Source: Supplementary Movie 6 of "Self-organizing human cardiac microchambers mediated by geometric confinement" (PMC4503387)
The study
The authors confine human pluripotent stem cells to small adhesive areas surrounded by non-fouling PEG, apply a cardiac differentiation protocol (the GSK3 inhibitor CHIR99021, then the Wnt production inhibitor IWP-4), and test how confinement affects cell fate and tissue formation.

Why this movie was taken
It demonstrates in-house MATLAB motion-tracking software on a live tissue from WTC human induced pluripotent stem cells after this protocol. No drug treatment is mentioned. Single panel, greyscale transmitted light, no fluorescent marker. The small red marks are probably the software's motion vectors, but the paper does not explain them. Methods for such recordings: Day 20, temperature-controlled stage, 20 frames per second, 500 frames. The file has 896 frames, about 407 distinct, so its playback timing is uncertain. No clock or scale bar; pattern shape and size are not stated for this movie.

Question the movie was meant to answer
Does the tissue move, and if so where, in what direction and with what timing?

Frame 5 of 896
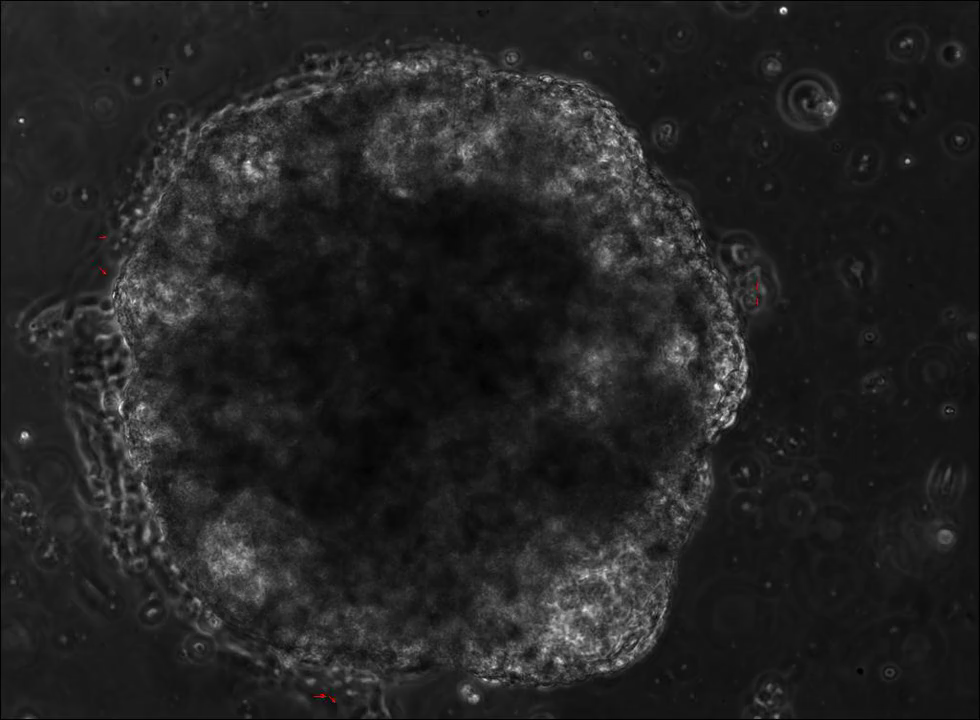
WTC iPSCs have built a compact, multilayered tissue here, thick enough at its centre to block most of the transmitted light, while its thinner rim and lobes let single-cell texture through. Along one flank, a loose fringe of flatter, elongated cells extends past the compact edge; these may be stromal or fibroblast-like cells, but nothing in this unlabelled movie identifies them. The sparse surroundings, holding only scattered round cells or debris, fit the non-fouling PEG that limits attachment.

In this protocol, CHIR99021 activates Wnt signalling to push cells toward mesoderm, and IWP-4 then blocks Wnt production so that mesoderm can become cardiac. In cardiomyocytes generally, an action potential admits calcium, the sarcoplasmic reticulum releases more, and sarcomeres shorten until calcium is pumped away; gap junctions pass excitation between cells, so a coupled tissue contracts together and recoils elastically. The movie tests whether this tissue does so, and where.

The tissue is probably between contractions: the few probable motion vectors lie at or beyond its margin, where tracking noise or drifting debris could produce them, and none covers the tissue body. One frame cannot separate rest from a tissue that never beats.

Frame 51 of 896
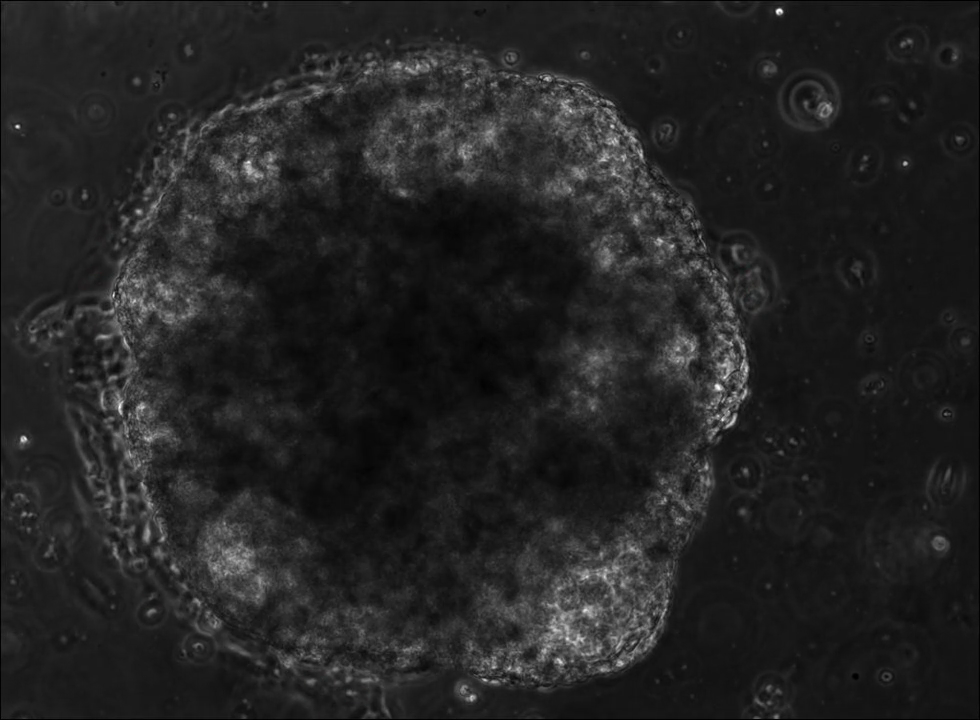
The tissue does not contract over this interval, but its margin is not fixed: the side lobe and the large lower lobe settle outward by about 0.15% of the tissue's width, quickly at first and then ever more slowly. No probable motion vector appears on the body, so this creep is below what the software marks. A decelerating outward drift of this kind fits the last of an elastic recoil, so the tissue was probably finishing a beat that began before the recording, although recovery from handling would look similar. Small free particles also jump slightly at the start and then creep. Part of that is probably movement of the medium, which also supports the earlier suspicion that the first peripheral vectors came from drift or noise.

If these cells are cardiomyocytes, this is diastole, with cytosolic calcium low and sarcomeres relaxed until a pacemaking cell next reaches threshold. Stem-cell-derived cardiomyocytes in other studies often pause for a second or more between beats, and this interval lasts roughly 0.8 to 1.3 seconds, given the uncertain playback. The pause therefore fits a slowly beating tissue, but no contraction has yet been seen.

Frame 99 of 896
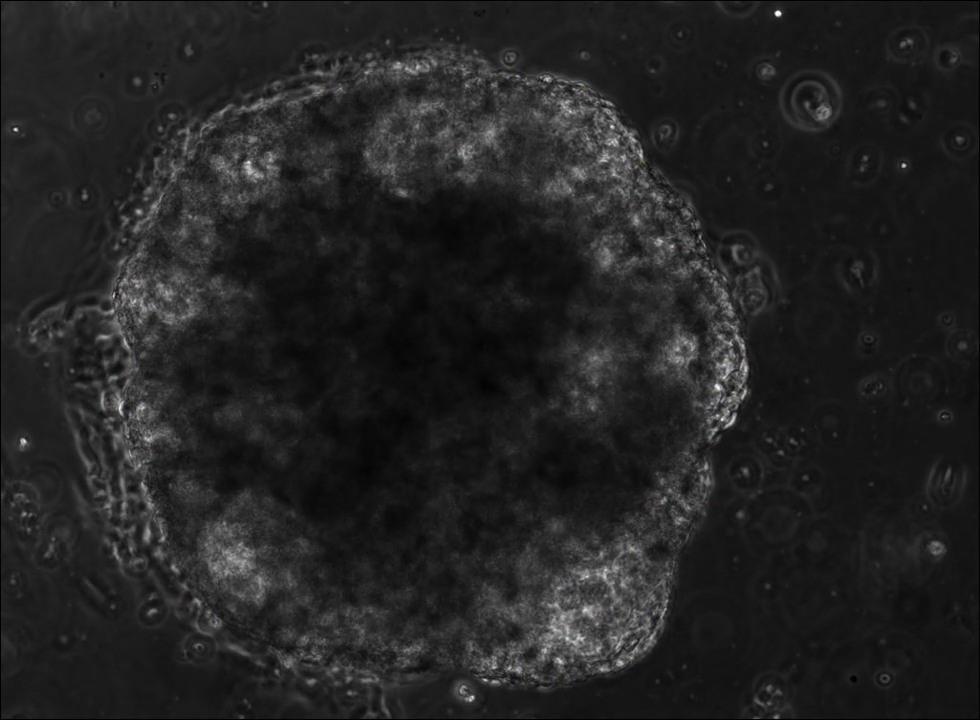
The tissue contracts once and relaxes, which rules out the possibility that it never beats. The lobed flank, the shoulder above it and the body beside the loose fringe all start inward within the same captured image and converge on the interior. The side lobe travels furthest, about 1.3% of the tissue's width, and the shoulder nearly as far. The body beside the fringe moves less than half as far, in the opposing direction. The tissue stays drawn in for a moment without vectors, then springs back, leaving about a tenth of the side lobe's displacement by the current frame.

The fast shortening and recoil take roughly 0.4 to 0.7 seconds, given the uncertain playback, which fits cardiomyocytes: calcium release activates sarcomeres, then calcium removal lets the strained tissue recoil. Near-simultaneous onset suggests electrical coupling. In human iPSC cardiomyocyte sheets, contraction begins at several sites even when excitation spreads from one [PMC7511828], so motion alone cannot locate a pacemaker.

Almost every region loses area at peak, by about 3 to 4% near the lobed flank and about 1% in the core. No sizeable region is visibly stretched, as a slack part pulled by its neighbours would be. The attached outer fringe barely moves.

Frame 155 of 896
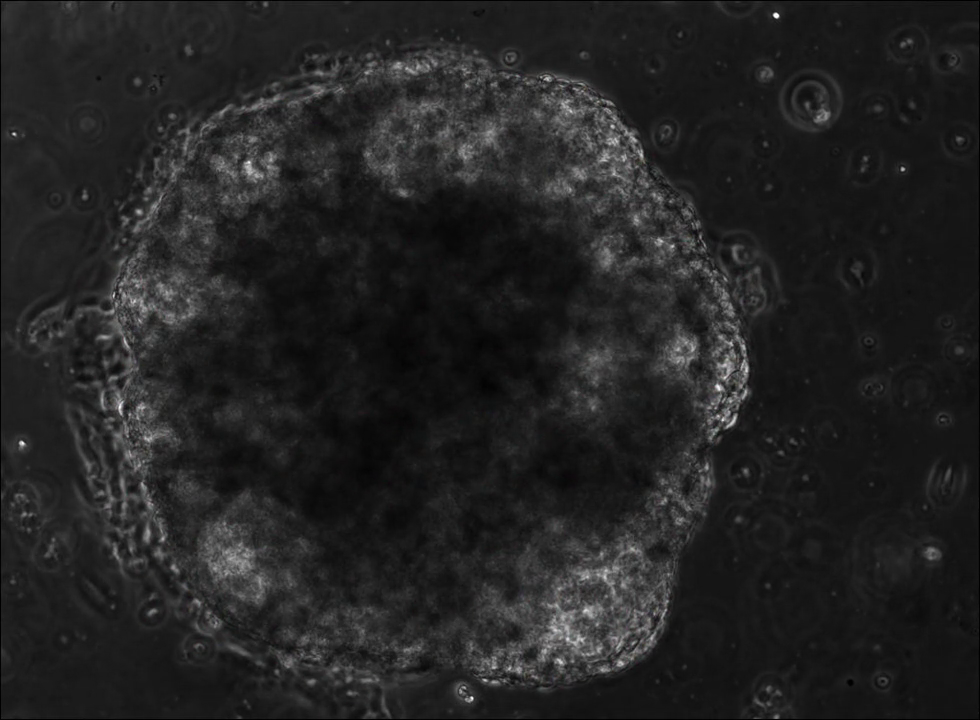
The tissue rests again after its first beat, but its relaxation has a slow tail. When the vectors vanished, the side lobe was still drawn in by roughly a seventh of its stroke. It and the large lower lobe keep creeping outward, ever more slowly, and reach their resting outline only well into this pause. Loose particles in the surrounding medium drift independently.

A fast recoil followed by a slow one is probably set by calcium removal and cross-bridge detachment first, and then by viscous relaxation of matrix and cells. A slow fall of residual calcium could add to the tail. If these are cardiomyocytes, calcium is being returned to the sarcoplasmic reticulum and extruded by sodium–calcium exchange, while pacemaking cells drift slowly back toward threshold. None of that electrical or calcium activity is visible here.

This quiet period lasts roughly 1.1 to 1.8 seconds given the uncertain playback, longer than the fast part of the contraction. The pattern so far is a brief, discrete beat followed by a long pause, rather than continuous quivering. One beat cannot yet establish a regular rhythm.

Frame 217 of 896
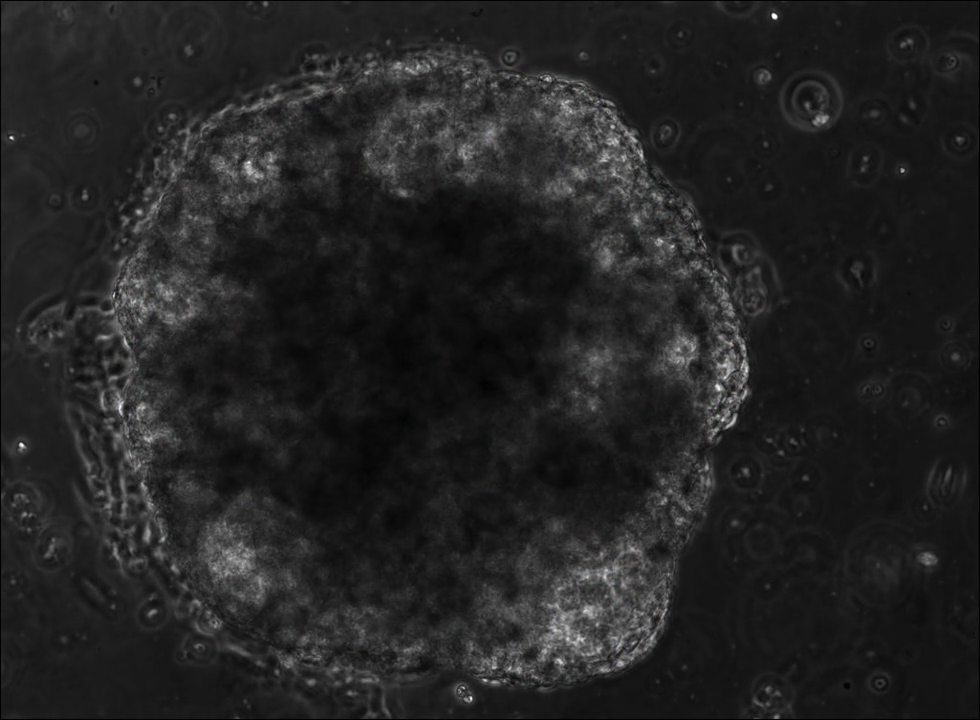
The tissue beats a second time, so its contraction recurs rather than being a single event. The side lobe again travels furthest, by almost exactly the same distance as in the first beat, and the large lower lobe follows. The body beside the loose fringe again draws inward by less than half as much, although the vectors there are sparse. The same uneven pattern and stroke in both beats suggest a stable difference in contractile cell content or anchorage.

The vectors then turn outward while the margin is still drawn in, so they report velocity rather than displacement from rest. The fastest step of recoil is about as fast as the fastest step of shortening. Relaxation is slow only in its final tail, when the margin settles back over the pause; about a twentieth of the stroke still remains at the current frame. Scattered directions in the dense core are probably tracking noise.

The two beats start roughly 1.5 to 2.5 seconds apart, given the uncertain playback. This fits spontaneous pacemaking, but one interval cannot establish regularity.

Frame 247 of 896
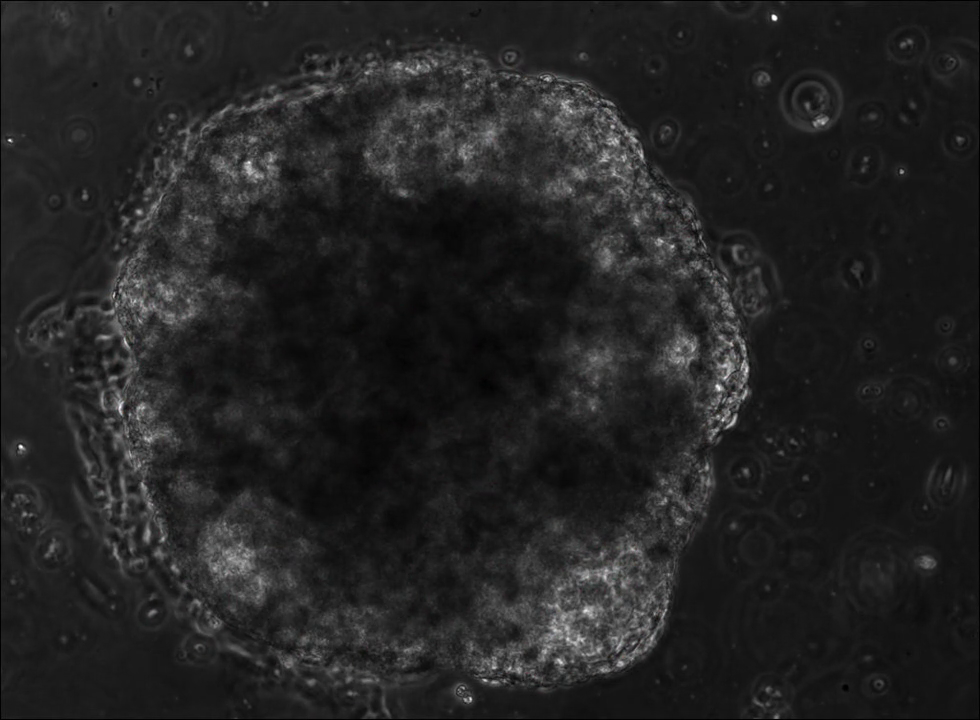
The tissue is resting after its second beat. Its lobes, the notch between them and the loose fringe all keep nearly the same positions, and no motion vectors appear on its body. A few loose particles in the medium creep by a small amount that the tissue does not share, so this is drift rather than contraction.

The rim has returned to nearly the same resting outline after two beats, with no visible progressive shortening. This fits elastic recoil of a tissue whose attachments hold, rather than one slowly pulling loose.

No small extra twitch follows the beat at this sampling. If these are cardiomyocytes, that gives no sign of a mechanical aftercontraction, which in other preparations can follow spontaneous calcium release. Smaller or purely electrical events would not show here. The pause has now lasted roughly 1.1 to 1.8 seconds, given the uncertain playback. That is already as long as the whole rest between the first two beats, so the third beat is due if the rhythm is steady.

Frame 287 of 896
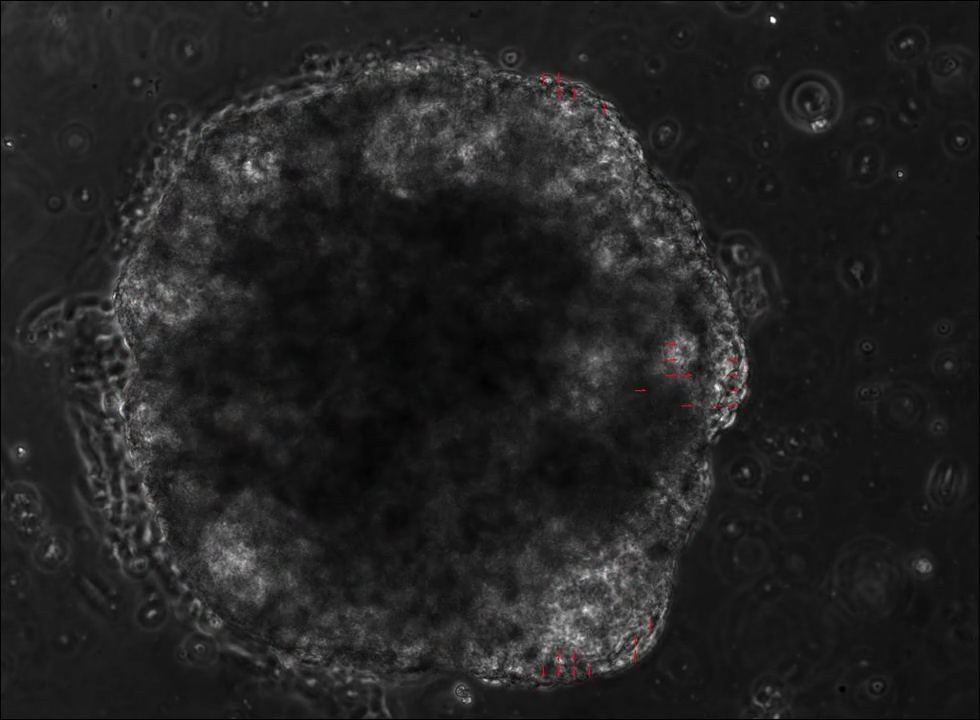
The tissue beats a third time and is late in its recoil. The lobed flank pulls inward, holds briefly and reverses outward. By the current frame roughly a fifth of the side lobe's stroke remains, and only a few vectors mark the lobe margins and shoulder, pointing outward at the side lobe. In cardiomyocytes this late phase would be calcium falling and the last cross-bridges detaching, while stretched matrix and anchored cells pull the tissue back.

The side lobe has moved furthest in all three beats and by nearly the same distance, so the asymmetry is a stable property of the tissue. The shoulder, the opposite flank and the lobes again begin moving within the same captured image. That keeps electrical coupling across the tissue a good explanation, even though the core's vectors thin out when flank motion is strong.

The third beat starts roughly 1.8 to 3 seconds after the second, given the uncertain playback, nearly a fifth later than the first interval would predict. Loose particles keep drifting at a similar pace through the pause, so the delay is probably real rather than repeated images. This is compatible with spontaneous pacemaking that varies from beat to beat.

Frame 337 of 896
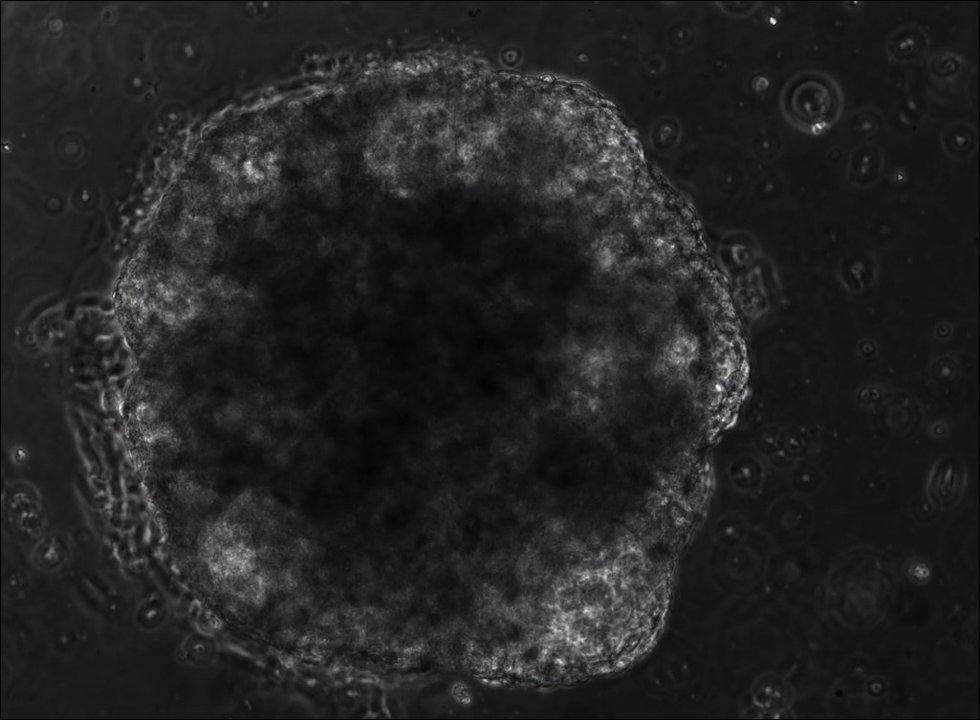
The tissue completes its third relaxation and then rests. The last vectors at the lobe margins disappear almost at once, but the side lobe still has roughly a fifth of its stroke to travel. It and the large lower lobe cover that distance slowly over this interval, with no further coordinated vectors. Only loose particles in the medium otherwise creep, independently of the tissue.

If these are cardiomyocytes, sarcomeres are now relaxing fully at low cytosolic calcium, and the next beat waits for pacemaking cells to depolarise to threshold. The slow tail is probably viscous settling of matrix and cells. The whole margin stays quiet together, with no isolated twitching at this sampling, which fits one shared beat cycle.

The pause has lasted roughly 0.8 to 1.3 seconds so far, given the uncertain playback. Three beats have now each been followed by a return to nearly the same resting outline, with no visible progressive shortening or detachment.

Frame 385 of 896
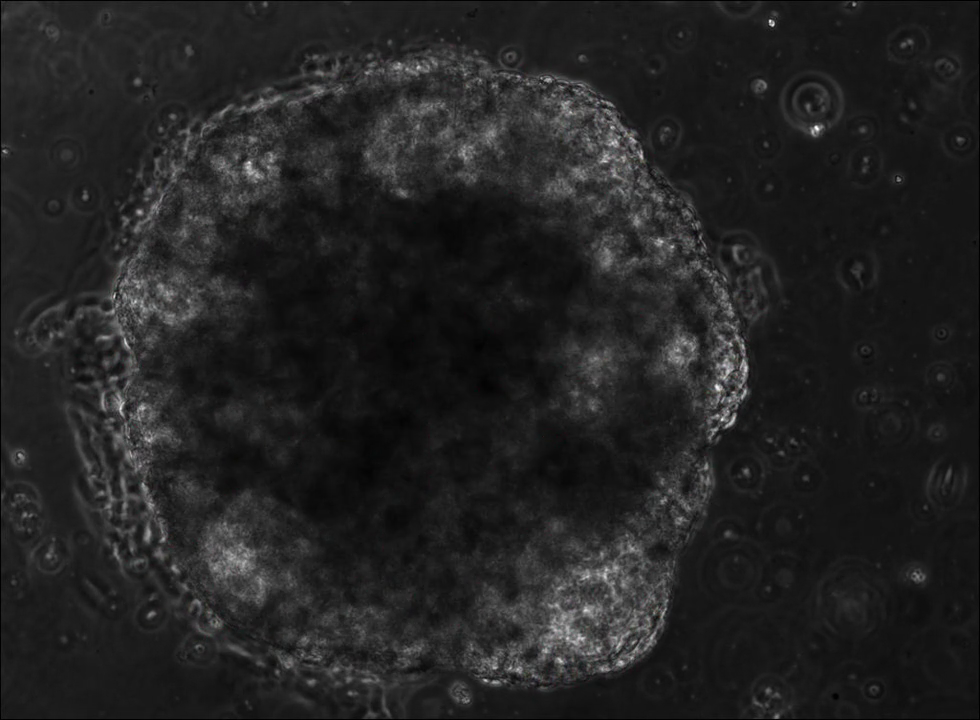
The tissue beats a fourth time and by the current frame has recovered all but roughly a seventh of its shortening. The side lobe again travels furthest, pulling toward the core while the large lower lobe draws up toward the same interior region, and its stroke matches the earlier beats. The scattered core vectors again thin out during the strong pull, although the core itself draws slightly together.

Inward vectors are already present while the margin has hardly moved, and outward vectors appear while it is still drawn in. Each set therefore describes the step about to follow, which supports reading them as velocity. Shortening takes at least as many images as the fast recoil, so the main relaxation is not slow; only its final settling is. Recoil is probably driven by strained matrix and anchorage once cross-bridges detach, with calcium removal setting when that happens.

The fast part of the cycle takes roughly 0.4 to 0.7 seconds, and starts roughly 1.6 to 2.7 seconds after the third beat, given the uncertain playback. Four similar beats fit sustained spontaneous pacemaking by cardiomyocytes, though calcium and voltage remain unseen.

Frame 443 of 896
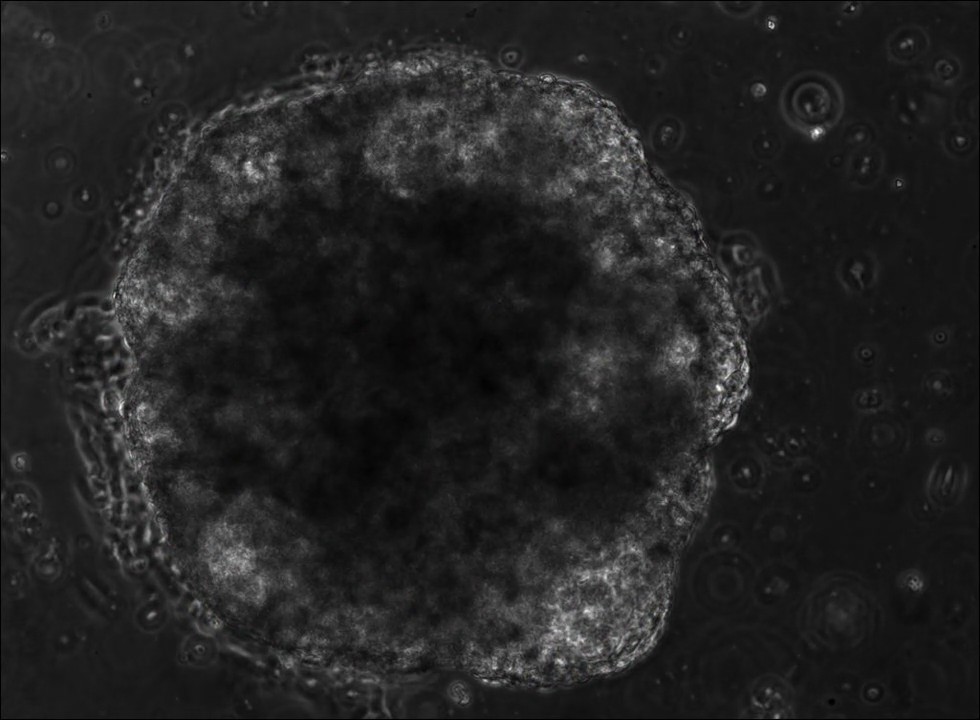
The tissue is in its fourth rest after a beat. From the current margin's last fast recoil onward, its side lobe and large lower lobe creep outward through the remaining seventh of their stroke, ever more slowly, and no motion vectors appear on its body. The loose fringe stays put. The free particles beside the lobed flank drift separately.

The outline comes back close to the earlier rests, so four contractions have left no visible shortening or detachment. If these are cardiomyocytes, they are in diastole, with calcium low and sarcomeres relaxed while pacemaking cells probably drift back toward threshold.

This pause has lasted roughly 1 to 1.6 seconds, given the uncertain playback, and includes no isolated twitch or early beat at this sampling. That is slightly shorter than the rest before the fourth beat, so it fits similarly spaced pacemaking but does not prove a regular rhythm; the next beat's onset will be a better test.

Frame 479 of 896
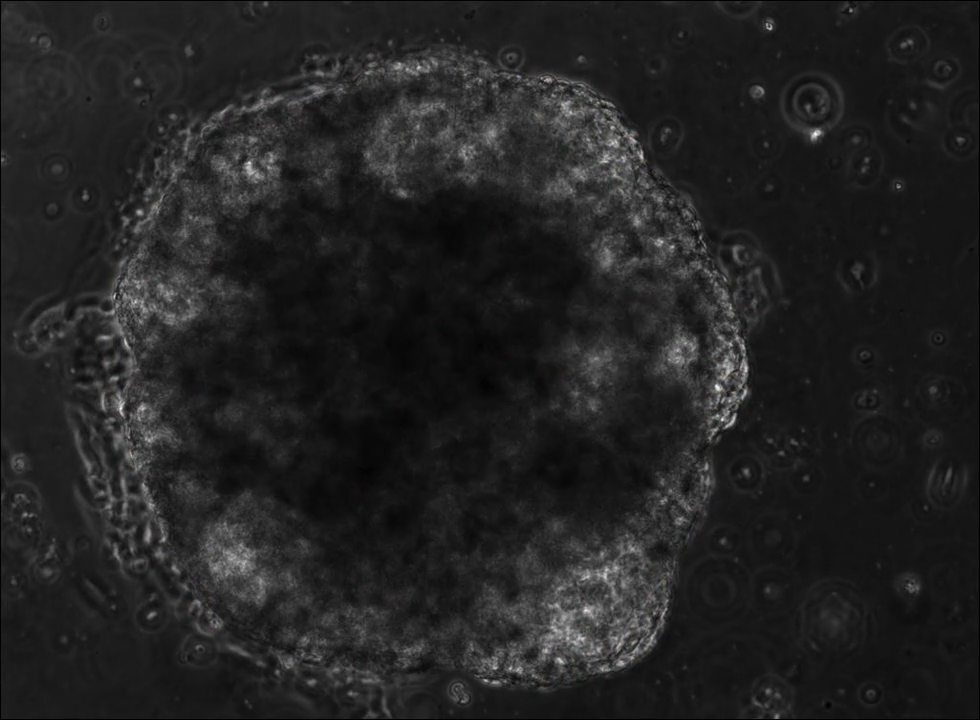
The tissue beats a fifth time and is nearly recovered by the current frame, with roughly a seventh of the side lobe's stroke left. The side lobe pulls toward the core and the large lower lobe draws up, finishing slightly later. The vectors next vanish while both lobes are still visibly drawn in, as they do at the peak of each earlier beat, and outward vectors follow. Drawn-in tissue without vectors is the clearest sign that they report velocity. It probably marks the turning point, where cross-bridge force roughly balances the load from strained matrix and anchorage before falling calcium lets the tissue spring back.

The side lobe again moves furthest, while the body beside the loose fringe draws inward by less than half as much, as expected if contractile cells or freedom to move remain unevenly distributed. The stroke is the same size as in the earlier beats, as expected if the same cells are recruited each time. The fast phase takes roughly 0.4 to 0.7 seconds and starts roughly 1.6 to 2.6 seconds after the fourth beat, given the uncertain playback. This interval is shorter than the longest so far but close to the others, which fits sustained spontaneous pacemaking with modest variation.

